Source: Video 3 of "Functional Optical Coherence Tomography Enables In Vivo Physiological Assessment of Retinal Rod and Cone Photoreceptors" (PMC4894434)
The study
The authors built a fast, high-resolution optical coherence tomography (OCT) system and use it on the eyes of living, anaesthetised adult northern leopard frogs (Rana pipiens). They measure intrinsic optical signals (IOSs), which are changes in near-infrared light reflected by the retina after visible light stimulation, without any dye or label.

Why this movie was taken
It follows the response to a short flash (10 ms, 532 nm green laser) over a long recording, up to 7 s; a companion movie uses a 500 ms stimulus. The view is one panel, a cross-section (B-scan) with retinal depth running vertically. Colours show IOS, not fluorescence: reflectance can rise (positive) or fall (negative) at each pixel. No colour key is printed; green appears to be near zero, warm colours probably increases and blue decreases. Raw scans were taken at 100 frames per second; the matching figure averages 100 frames (1 s) per image, so movie frames are probably 1 s apart. No clock, layer labels or scale bar are printed.

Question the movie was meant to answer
Where in the depth of the retina does reflectance change after a brief flash, and how does this change over several seconds?

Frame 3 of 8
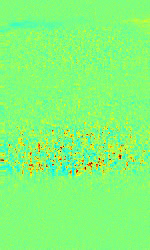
This is the living frog retina in cross-section, probably with the vitreal surface and ganglion cells uppermost, bipolar, amacrine and horizontal cells in the middle, and photoreceptors and pigment epithelium deepest. Frog rods have unusually long, thick outer segments packed with rhodopsin discs. Their rhodopsin absorbs 532 nm light well, and some cones do too. From other work, the activated pigment drives transducin and phosphodiesterase; cGMP falls, cation channels close, the cell hyperpolarises and glutamate release drops, passing the signal to the inner retina. The experiment asks which of these layers changes its near-infrared reflectance after a 10 ms flash, and for how long.

The photoreceptors change abruptly here. In the two preceding frames the retina is almost flat; now a deep band, probably inner and outer segments, varies about four times more than before, so the unmarked flash probably came between frames 2 and 3. The early flatness is partly built in if those frames supplied the baseline, but empty depths rise only about 1.4-fold. Strong increases lie beside weaker decreases, some in short columns along the cell axis, which suggests outer segments changing length, water content or disc order, with interference setting the local sign. Isolated Xenopus rods shorten by 100-330 nm after a bright flash (PMC7384764). The inner layers barely exceed the rise of the empty depths, so a shift of the whole retina is a poor explanation. The smooth streaks at the vitreal surface were already there, more weakly, before this onset, so vessel flow or slight movement probably makes them.

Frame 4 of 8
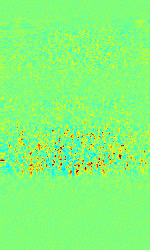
The photoreceptors hold and slightly strengthen their response, probably a second further on and long after a 10 ms flash would have ended. Nearly all strong sites keep their sign, and the spread of change grows by about a tenth. It grows most, by about a quarter, on the side toward the photoreceptor nuclei, while near the outer edge some sites deepen and others fade, including part of one bright column. The layer shows no recovery.

This persistence argues against random noise. The decrease at the vitreal surface has gone while the deep pattern stays, which weakens shared tissue movement as its main cause.

In Xenopus rods, a bright flash suppresses the channel current for about five seconds, and the shortened outer segment takes about ten seconds to regain its length (PMC7384764). Altered disc spacing or slow water movement could therefore sustain these signals, but the frames cannot separate the two.

The inner retina now begins to change as well. Its speckle, in the layers near the ganglion cells and in a thin layer that is probably the outer plexiform layer, grows by about a third, and many sites repeat from the frame before. Delayed synaptic activity or a slow local drift could both do this.

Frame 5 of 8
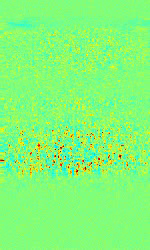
The photoreceptors still hold their response, now with a slight redistribution rather than recovery. Most strong sites in the outer-segment band keep their position and sign. Several increases in the middle of its depth strengthen, while some of both signs at its outer edge, toward the pigment epithelium, weaken. Rods and cones, or different stretches of one long rod, may be changing at different rates; the gains and losses are small, so this is only a guess.

The vitreal surface behaves differently: the smooth decrease seen in frame 3 returns at the same place after vanishing for one frame. Frog retina has no internal vessels but carries blood vessels on this surface, so blood flow or slight movement could explain it. Because the deep pattern does not reorganise with it, shared movement remains a poor explanation for most of the photoreceptor signal.

The inner retina keeps its new speckle at nearly the same strength, and most of it falls on the same sites as in the frame before. It is therefore a lasting change rather than random noise, although the frames cannot separate synaptic activity from slow drift.

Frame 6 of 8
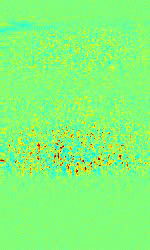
The photoreceptors are still in their altered state, probably three seconds after the first frame I described, with no sign of general recovery. Most strong sites keep their place and sign. A few increases midway through the outer-segment band grow or lengthen along the cell axis, and separate spots partly join into short columns, while other increases nearby weaken. Frog rods are long and stand parallel to this axis, so a change spreading along one outer segment could look like this; shifting interference could too. Such slow, local adjustment fits gradual water or disc-spacing changes better than the flash itself, but does not identify the mechanism.

At the vitreal surface, the smooth decrease widens and reaches the edge of the view without a matching shift in the photoreceptors. This suggests a separate source, such as local blood flow or surface movement.

The innermost neural layers change a little further: their speckle grows by about an eighth, largely on sites already altered, and now varies more than twice as much as before the flash. The layer that is probably outer plexiform has stopped growing. A build-up of synaptic activity over seconds would fit, but so would slow tissue drift.

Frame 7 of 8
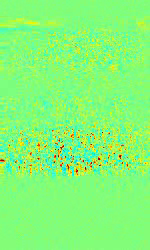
The photoreceptors still hold most of their response, probably about four seconds after my first frame. The strongest increases and decreases in the outer-segment band keep their places and signs, so there is still no general recovery. Two of the increases that lengthened midway through the band last time now weaken or break up. This makes my idea of a change spreading along single outer segments less likely; small interference shifts or noise on top of a stable response fit better.

The vitreal surface reverses: the smooth decrease becomes an increase, with a thin decrease just beneath it. Opposite signs stacked at a reflective boundary suggest that the surface shifted slightly in depth, perhaps from a vessel pulse or eye movement, rather than a neural response. The photoreceptors do not reverse with it.

The inner retina stops growing and holds its weak speckle. At its deep border, probably where the inner plexiform layer meets the bipolar and amacrine cell bodies, one small patch of increase that has been building since frame 4 strengthens by about two thirds. It stands out from its surroundings, but a single patch is too little to assign to synaptic activity.

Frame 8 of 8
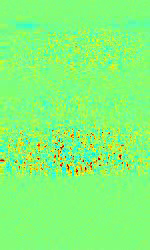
The photoreceptors remain in their altered state as the movie ends, probably about five seconds after my first frame. Nearly all the strong increases and decreases in the outer-segment band keep their place and sign. Toward the pigment epithelium, a few decreases deepen and one column of increase fades, changes no larger than the earlier fluctuations; the video coding carries faint texture over from the frame before, so its exact repetition is not evidence of stability. I never see recovery begin, so the movie gives only a minimum duration. That fits a slow structural change: isolated Xenopus rods need about ten seconds to regain their length after a bright flash (PMC7384764). A lasting displacement of the outer segments relative to the baseline would look similar, and could itself be part of the response.

The vitreal surface reverses again, its increase giving way to a decrease as strong as those before. This back-and-forth supports vessel or eye movement there, while the photoreceptors stay steady.

The inner retina holds its weak speckle, still more than twice as variable as before the flash, and the small patch of increase persists at the same strength. Neither layer returns toward baseline in this recording.

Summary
Frog photoreceptors catch light in outer segments packed with pigment discs. From other work, activated rhodopsin lowers cGMP, channels close, glutamate release falls, and the signal passes to bipolar, amacrine and ganglion cells. Outer segments also shorten: isolated Xenopus rods lose 100-330 nm after a bright flash and take about ten seconds to recover (PMC7384764).

The retina is nearly flat in frames 1 and 2. In frame 3 the photoreceptors change abruptly, with strong increases beside weaker decreases and a spread about four times the earlier level; the unmarked flash probably came just before. The response grows by about a tenth in frame 4, mostly toward the photoreceptor nuclei. In frames 5 and 6 some mid-depth increases grow, but two weaken in frame 7. Most strong sites keep their sign through frame 8, without general recovery. The inner retina follows more weakly and slowly: it barely changes in frame 3, rises in frame 4 and again in frame 6, then holds. The vitreal surface fades, returns, reverses and reverses again, and fluctuated before the photoreceptor onset too, so vessel or eye movement probably drives it.

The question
Where: reflectance changes most in the deep band, probably the photoreceptor inner and outer segments, with both signs mixed. Inner layers, probably the ganglion-cell and inner plexiform layers and the outer plexiform layer, change less. How it changes: the photoreceptor pattern appears between frames 2 and 3, is near full strength at once and persists for probably about five seconds with local remodelling, while the inner retina climbs over about three seconds to a little over twice its starting spread. Comparing frames 2, 3, 6 and 8 shows this best. At probably one second per frame, latency within the first second is hidden, and recovery is not reached. The early frames probably supplied the baseline, which flattens them somewhat, but far too little to explain the photoreceptor step. A shift of the whole retina fits poorly, because the inner layers barely change at onset. Without a no-flash recording I cannot prove that the flash caused the pattern. Layers and sign are inferred, because no labels or colour key are printed.

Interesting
First, neighbouring photoreceptor sites hold opposite signs for seconds. Individual outer segments may shorten, swell or shift slightly, with interference setting each sign. I am sure of the persistence, unsure of the cause. Phase-sensitive OCT of single rods, with no-flash controls and transducin or phosphodiesterase block, would test this.

Second, the inner retina changes late and weakly, and one small patch at its deep border builds from frame 4 to frame 7 and stays. In the companion 500 ms recording, the inner speckle grows about threefold after onset. In mice, too, short pulses mainly change photoreceptors while longer or flickering light also changes inner layers (PMC9013890). Synaptic activity or swelling of neurons or Müller cells could explain this; slow drift could too. Confidence in the rise is fairly high, in its cause low. Repeated flashes with and without glutamate-receptor blockers, and no-flash runs, would separate these.

Third, the deep response is densest centrally and thins toward both sides, and the inner change does the same. The flash may have lit the centre more, or the light returning from the sides may be weaker. Confidence in the pattern is moderate, in its cause low. Moving the stimulus while keeping the scan fixed, and normalising to baseline reflectance, would separate these.

